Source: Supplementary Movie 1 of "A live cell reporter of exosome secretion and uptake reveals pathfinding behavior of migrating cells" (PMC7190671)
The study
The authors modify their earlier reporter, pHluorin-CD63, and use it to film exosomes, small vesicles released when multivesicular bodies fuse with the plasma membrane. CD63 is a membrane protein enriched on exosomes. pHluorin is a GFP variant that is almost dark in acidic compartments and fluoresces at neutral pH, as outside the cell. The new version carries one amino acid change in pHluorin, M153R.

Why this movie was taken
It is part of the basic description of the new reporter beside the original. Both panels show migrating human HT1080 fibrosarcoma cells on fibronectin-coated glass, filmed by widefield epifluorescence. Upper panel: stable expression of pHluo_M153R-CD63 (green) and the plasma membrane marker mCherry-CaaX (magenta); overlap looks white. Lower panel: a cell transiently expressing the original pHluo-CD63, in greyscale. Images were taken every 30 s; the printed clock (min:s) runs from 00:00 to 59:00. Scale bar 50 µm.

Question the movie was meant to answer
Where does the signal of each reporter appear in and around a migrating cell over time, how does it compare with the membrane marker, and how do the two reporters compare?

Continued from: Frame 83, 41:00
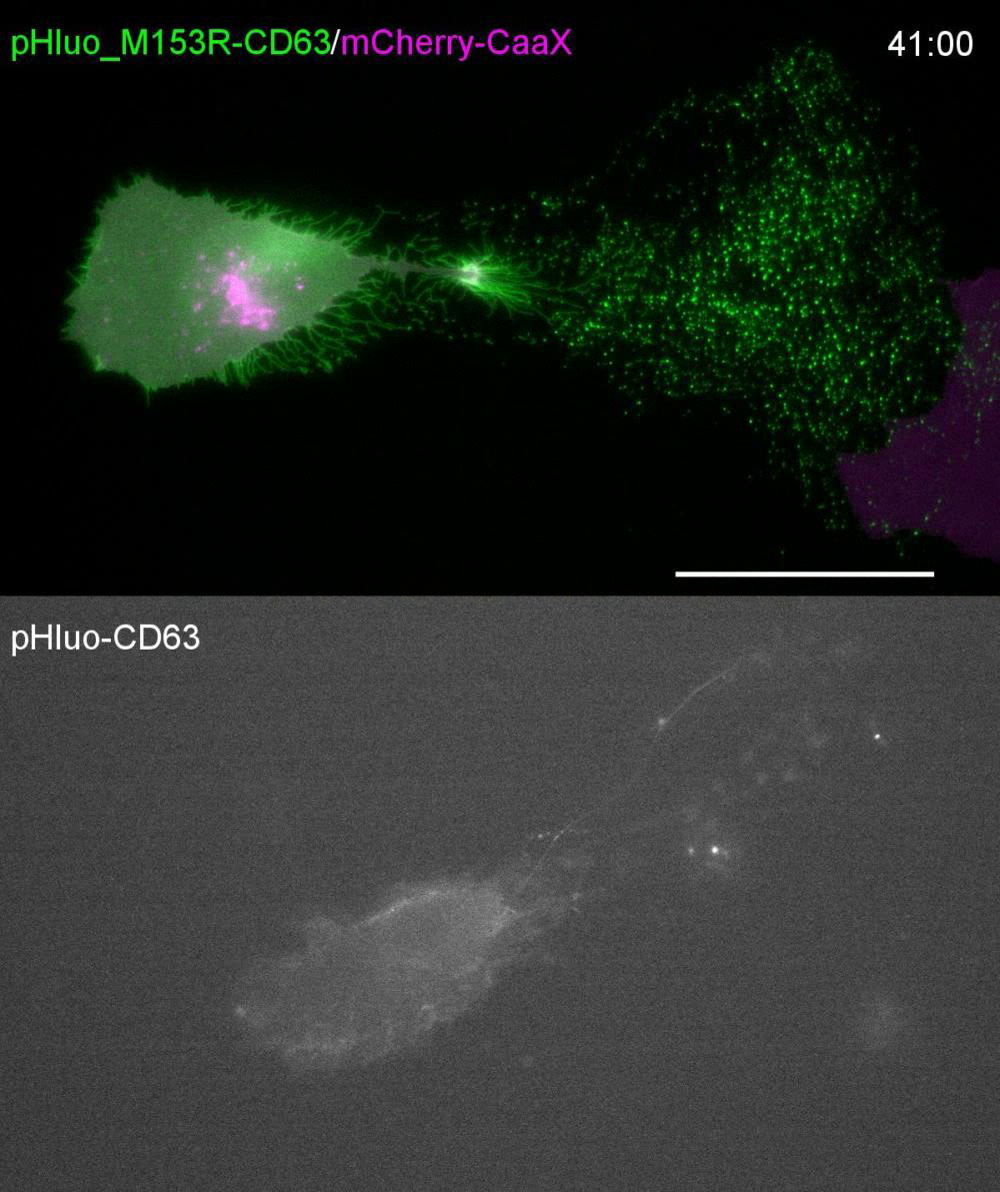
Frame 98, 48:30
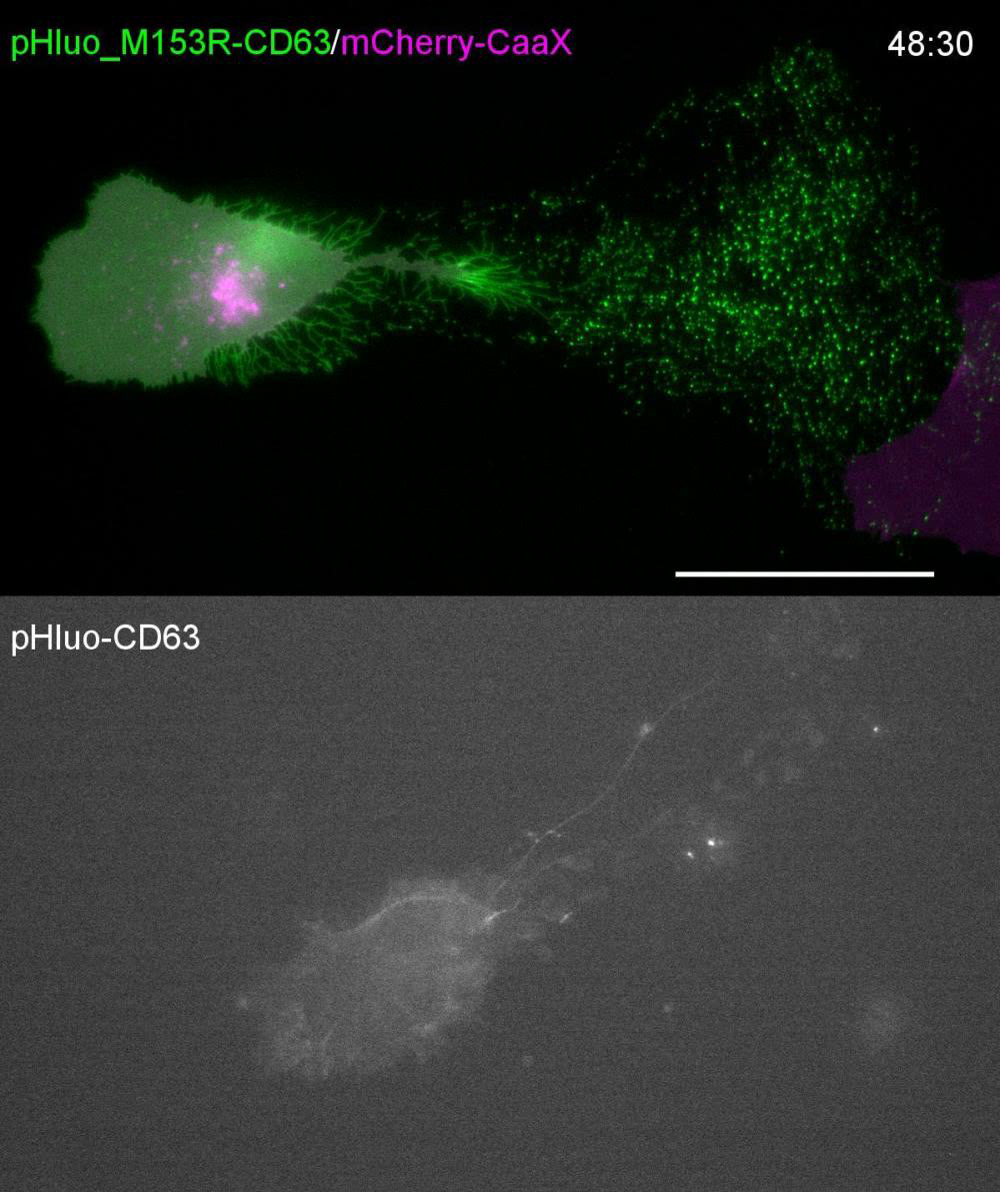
The pHluo_M153R-CD63 cell now moves its front and body ahead of a tail that is losing its piled-up membrane. The front gains about 6 µm and its spikes give way to a rounder margin, probably as branched actin fills in between them. The knot slides about 3 µm more, while the body's rear advances about 3–4 µm, so the neck stops shortening. From about 45:00 the knot fades in both markers, mCherry falling to a third, and by 48:30 it is nearly gone, leaving a flatter neck running into the CD63-rich fibre fan. Tension probably unfolds the membrane into the neck and fibres; vesicle release need not be invoked. The fan persists, but flank fibres do not all survive: near 45:30 a long lower one parts, its inner piece recoiling with a bright bead and its outer end left as a short rod, and by 48:30 an upper one has lost its outer branch beside isolated dots.

The neighbour withdraws about 2 µm along its edge and gives up its ledge; the uncovered puncta stay put.

The original-reporter cell rounds up and pulls its front back slightly. The distant fibre's bead shifts about 3 µm toward the cell and the fibre now appears continuous with its rear, so it is probably a tethered retraction fibre under tension.

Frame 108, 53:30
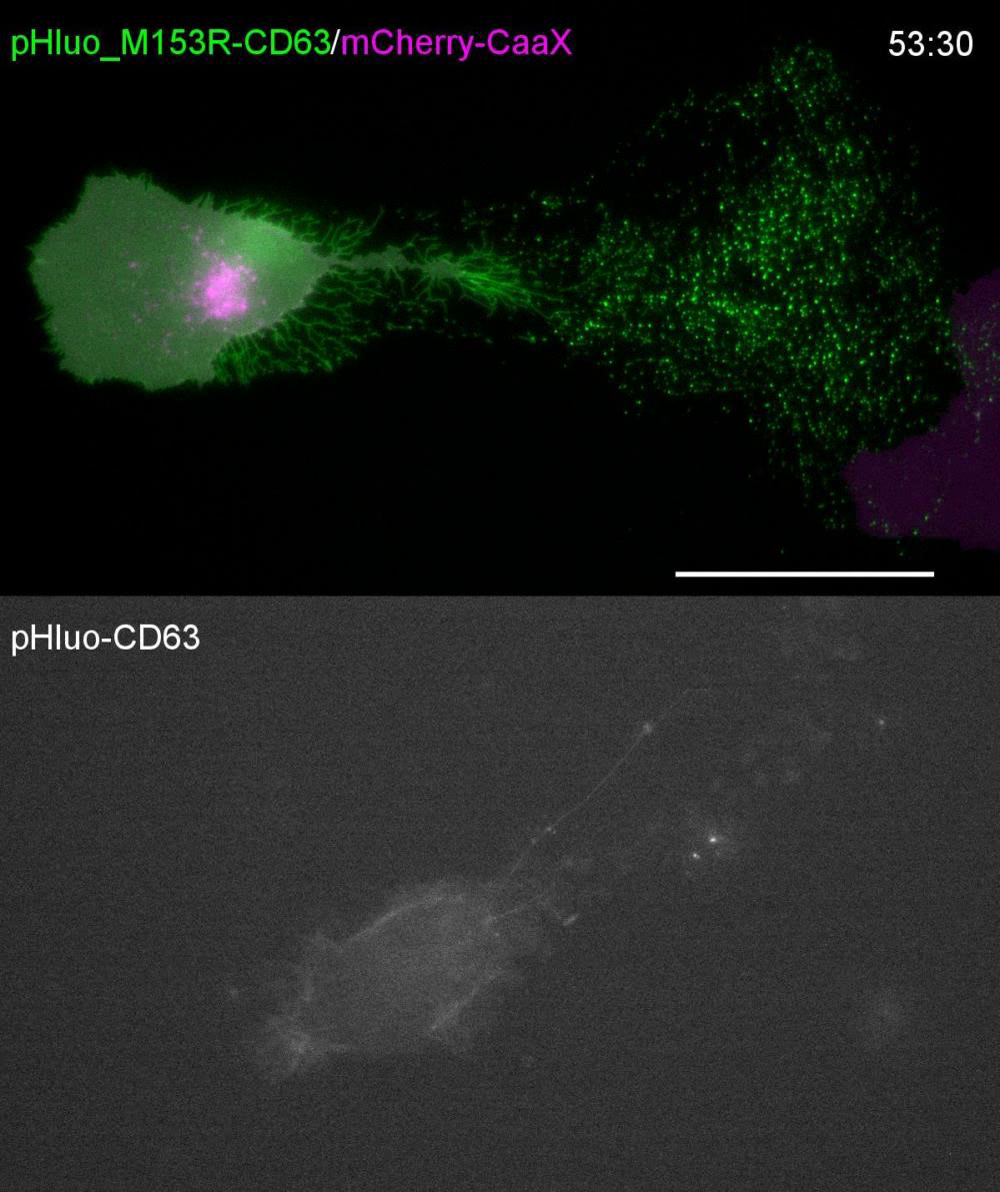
The pHluo_M153R-CD63 cell is now catching its rear up with its front. The leading edge gains only about 1 µm on average and has largely stalled by 51:00, apart from one notch that fills in, while the rear of the body is drawn forward about 2–4 µm, mostly before 52:00, and then pauses too. Actomyosin contraction at the back probably briefly outpaces actin protrusion. The neck lengthens because its far end stays tethered, and the last of the former knot thins into splayed fibres. As the lower flank withdraws, its CD63-rich fibres lengthen outside the body with no clear new break-up; on the opposite flank one short fibre dwindles to a dot by 53:30. The mCherry-rich cluster compacts and moves forward about 2 µm, still pHluorin-poor.

The neighbour reshapes slightly and dims in mCherry, while the trail puncta keep their pattern.

The original-reporter cell narrows as its lower margin draws in, and ridges line both sides, probably membrane folded by contraction. The near part of its retraction fibre straightens while the bead barely moves, supporting tension between anchored points. Its dimming includes the background, so it does not show loss of surface CD63.

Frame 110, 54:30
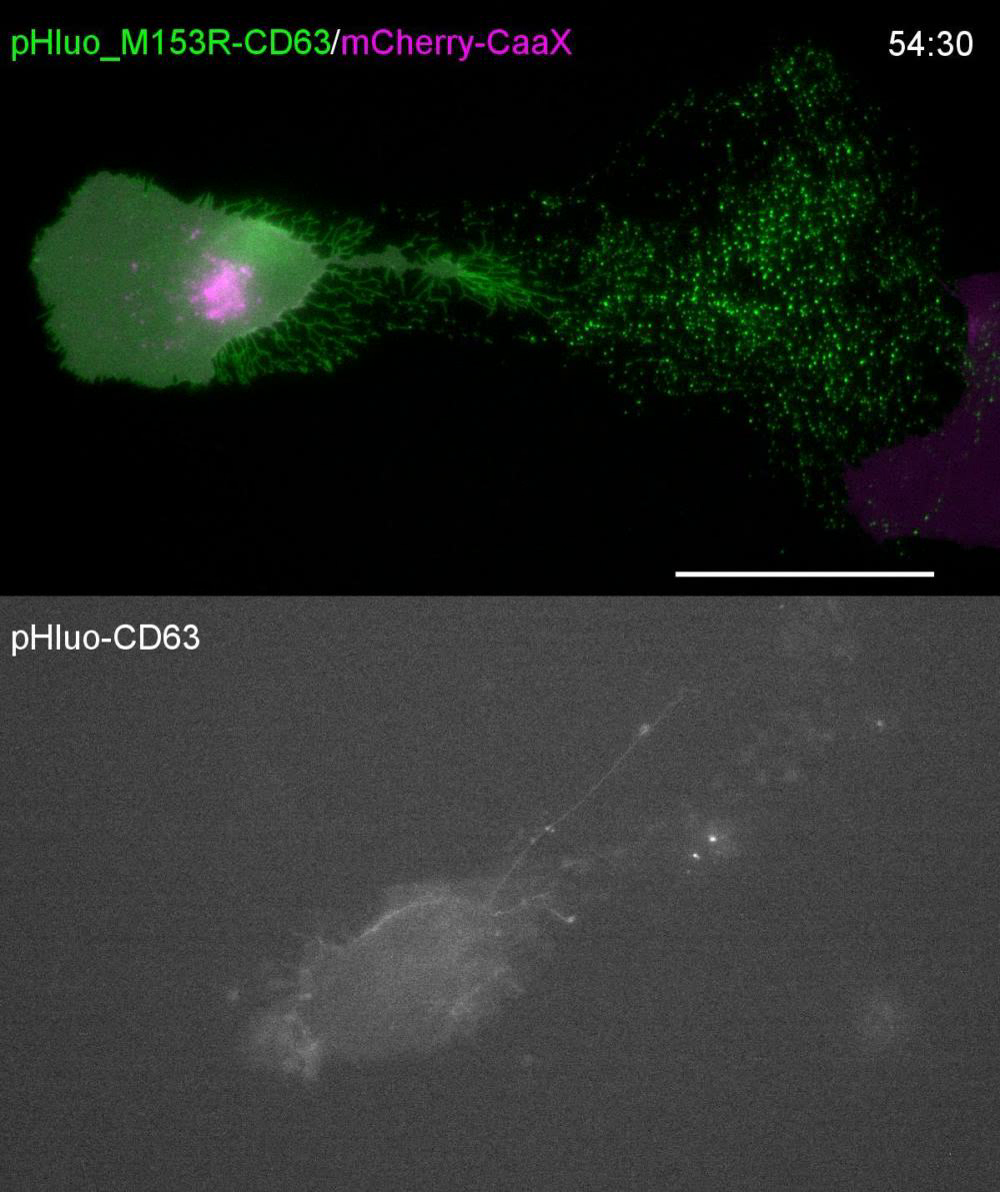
The pHluo_M153R-CD63 cell pauses. Its front holds or slips back by less than 1 µm over most of its length and its neck keeps its shape, so neither protrusion nor rear contraction is winning over this minute. The tension already stored in its fibres still acts: between 54:00 and 54:30 the longest remaining upper-flank fibre snaps and its inner part recoils, stranding a small bright CD63 fragment where its tip had been. Such breaks are over within a frame, so 30 s sampling shows their result rather than their course. The mCherry-rich cluster loosens slightly, probably by motor-driven transport, and stays pHluorin-poor.

The neighbour withdraws its upper margin about 3 µm, leaving a concave edge, while the main trail of puncta keeps its pattern.

The original-reporter cell is busier. Its lower ridge curls into a compact patch by 54:00 and then disperses, as a folding ruffle would, while its front grows fine spikes and small ruffles, probably from actin assembly. Beyond the bead, the retraction fibre swings from a bend into a straight line while the bead shifts less than 1 µm. Its far end is therefore probably less firmly anchored than I suggested at 53:30. The overall brightening includes the background, so it does not show added surface CD63.

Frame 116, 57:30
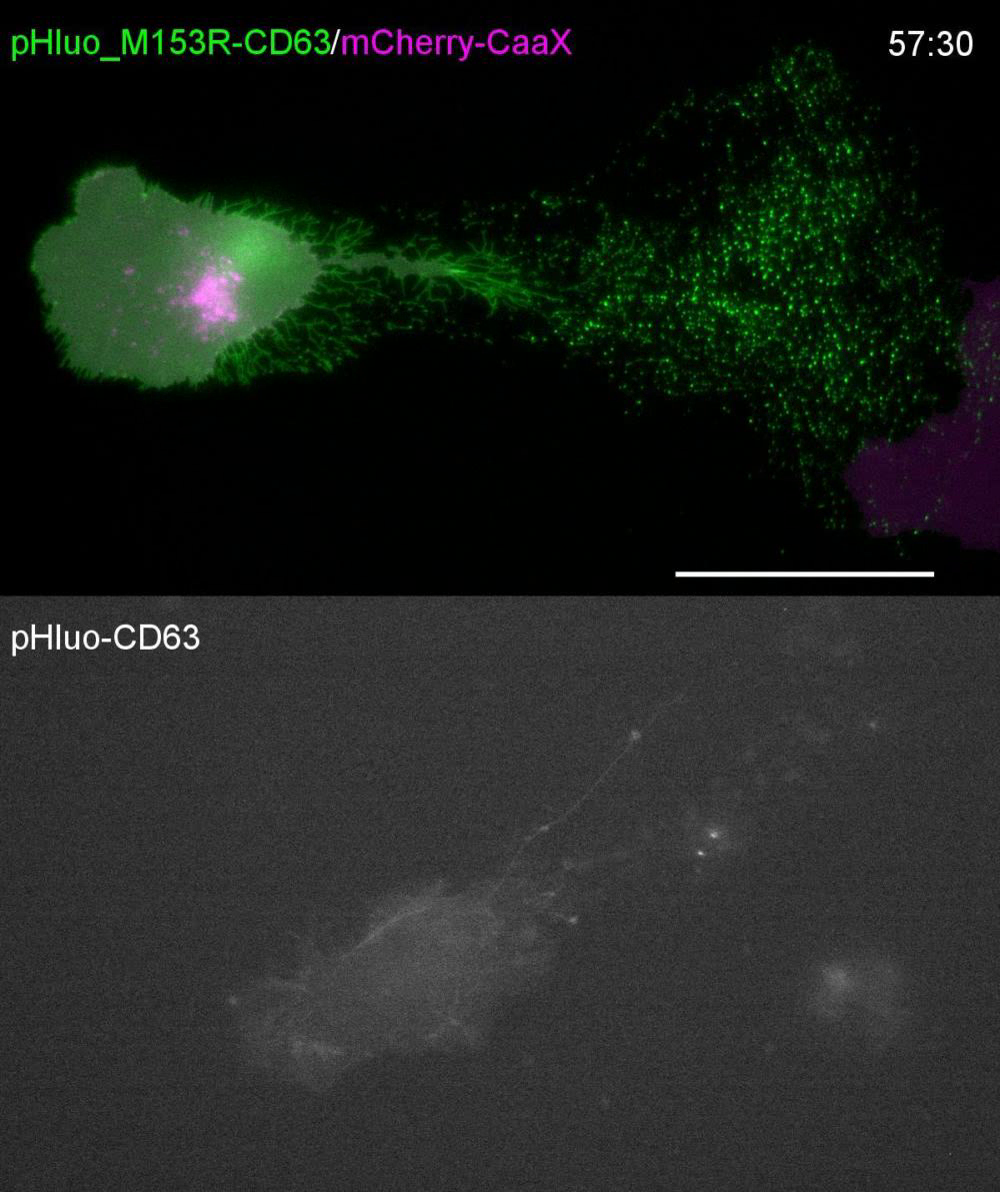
The pHluo_M153R-CD63 cell resumes slow remodelling after its pause, but hardly travels. One front corner pushes out a rounded lobe from about 56:30, probably through local actin assembly, while the notch beside it deepens and the rest of the front holds. The mCherry-rich cluster moves forward about 2 µm although the body's rear gains less than 1 µm, so organelles are shifting inside the cell. The neck loses its lumps, probably as tension draws out the piled-up membrane. The remaining fibres and trail puncta hold fast, while the stranded fibre fragment shrinks to a faint dot; no burst of new CD63 deposits appears.

The neighbour withdraws its top edge further but spreads slightly below it.

The original-reporter cell flattens its front ruffle into a faint, wider lamella. Its retraction fibre kinks near the cell, while the bead and far end both shift 2–3 µm cellward, supporting weak distal anchorage. A diffuse body that arrives behind the cell from 55:30 drifts about 5–13 µm per 30 s step, too fast for crawling, and passes over a faint out-of-focus patch present since the start. It is probably a floating fragment, not exosome release. The late dimming again includes the background.

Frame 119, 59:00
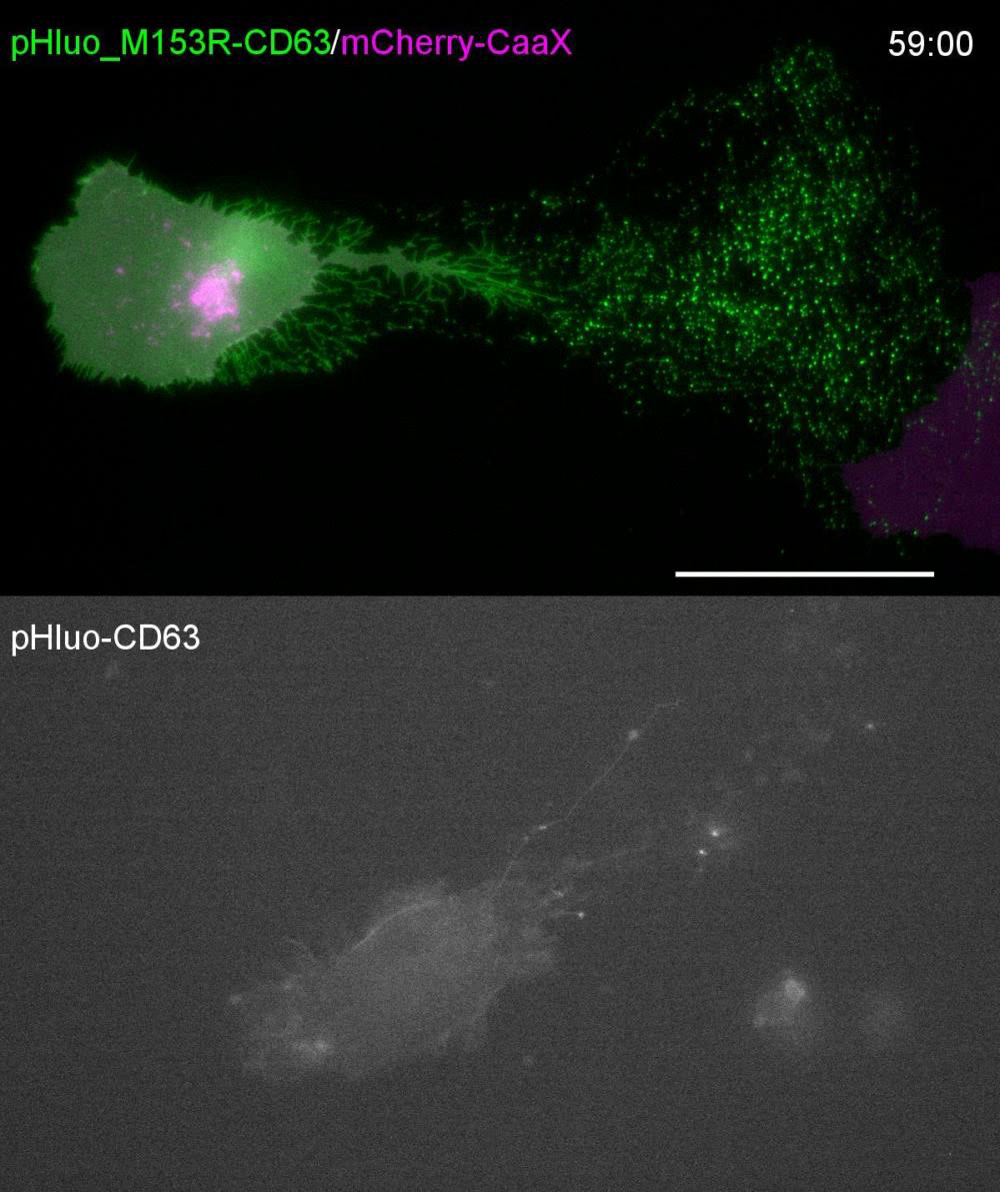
The pHluo_M153R-CD63 cell ends the hour still polarized and tethered. Its new front lobe ruffles at its rim, then becomes a narrower, spiky corner, probably because its protrusion did not adhere well. The body's rear barely moves, and the neck becomes lumpy again, so the smoothing at 57:30 was temporary. The mCherry-rich cluster compacts but stays pHluorin-poor. The fibres and trail hold fast as the neighbour partly refills its concave edge. Most of that trail predates the movie, so its formation was not witnessed; only the dots added beside the neck were seen to form, from breaking fibres.

The original-reporter cell draws in its lower rear margin, while its front ruffle condenses into a patch. Its retraction fibre kinks beyond the steady bead, again suggesting a loose far end. The floating body moves clear of the faint, fixed out-of-focus patch it had been crossing; it slows and sharpens, probably settling onto the glass. M153R gives the clearer membrane and deposits here, but differences in expression and display keep the mutation's contribution unresolved.

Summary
HT1080 cells crawl by coupling actin-driven protrusion at the front to contraction and adhesion release at the rear. pHluorin fluoresces where CD63 meets neutral medium, so it reports surface membrane and released material; acidic endosomes stay nearly dark. Over 59 min the pHluo_M153R-CD63 cell advanced its front by about 24 µm. Until 15:00 it mainly reshaped its front. From about 16:00 its tail respread into a lobe joined to the body by a narrowing neck. The body moved ahead of this anchored lobe by 26:00. The lobe collapsed into a knot by 35:30, slid forward by 41:00, and flattened into splayed CD63-rich fibres by 48:30. Meanwhile, flank fibres repeatedly snapped or fragmented, leaving CD63 dots on the glass (04:00, 19:00, 22:00, 35:00, 45:30, 54:30). The cell ended still tethered. Its older CD63 trail held its pattern throughout, even as a neighbouring cell spread over it and withdrew. The original-reporter cell advanced notably by 38:00, then rounded up, with a beaded retraction fibre behind it. No secretion burst was seen, though 30 s sampling could miss single fusions.

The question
The movie answers this partly. Localization is clear: pHluo_M153R-CD63 and mCherry-CaaX overlap on the cell body, CD63 dominates fibres and trail puncta, and mCherry dominates the perinuclear compartments, which add little pHluorin to the surrounding membrane signal (00:00, 26:00, 59:00). Fibres appeared as the neck and flanks withdrew (26:00–53:30), and some became isolated dots. The main trail fits exosomes but predates the movie; the dots seen forming came from fibres, so migrasomes, fibre remnants or vesicles carried on fibres must contribute at least locally. The original reporter also marks the body, fibres and some dots, but only faintly (00:00, 48:30, 59:00). M153R gives the clearer picture here. In bacteria it brightened pHluorin in vivo about 2.5-fold and stabilized its fusions without making the mature protein brighter (PMC3086926). Yet stable versus transient expression, different cells and separate displays prevent crediting the mutation here. Background swings also prevent a stability comparison.

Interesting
1. The neighbour moved over trail puncta and uncovered them unchanged by 13:00, 30:30 and 48:30. They probably bind fibronectin or glass more strongly than this cell pulls. I am confident they are anchored, but slow uptake would be missed, since acidified pHluorin darkens. The same study's tandem mScarlet movie is described as showing deposits endocytosed and acidified, so uptake is possible; counting it with and without integrin blocking would test how adhesion limits it.

2. A diffuse CD63-rich zone travels with the rear of the body beside the mCherry-rich cluster (00:00, 26:00, 59:00). Its pHluorin is 1.3–1.5 times the body level while mCherry barely rises, which argues against thick surface membrane alone. Newly made reporter in the near-neutral secretory pathway is possible. My confidence is low. Brief acidic medium should darken surface signal and initially spare internal signal; confocal imaging with ER and Golgi markers would locate it.

3. Retraction fibres are CD63-dominated from the start and can break into CD63 dots. Their mCherry is under half of what the body's marker ratio predicts, although the neighbour's thin fibres do show mCherry, so tetraspanin enrichment is likely, with display clipping a remaining doubt. Elsewhere, retraction fibres eventually break and free their migrasomes (PMC5674152). I am confident of the break-up but unsure what the dots are: an exosome cargo marker absent from the plasma membrane, filmed by faster TIRF, would separate trapped exosomes from migrasomes and fibre remnants.

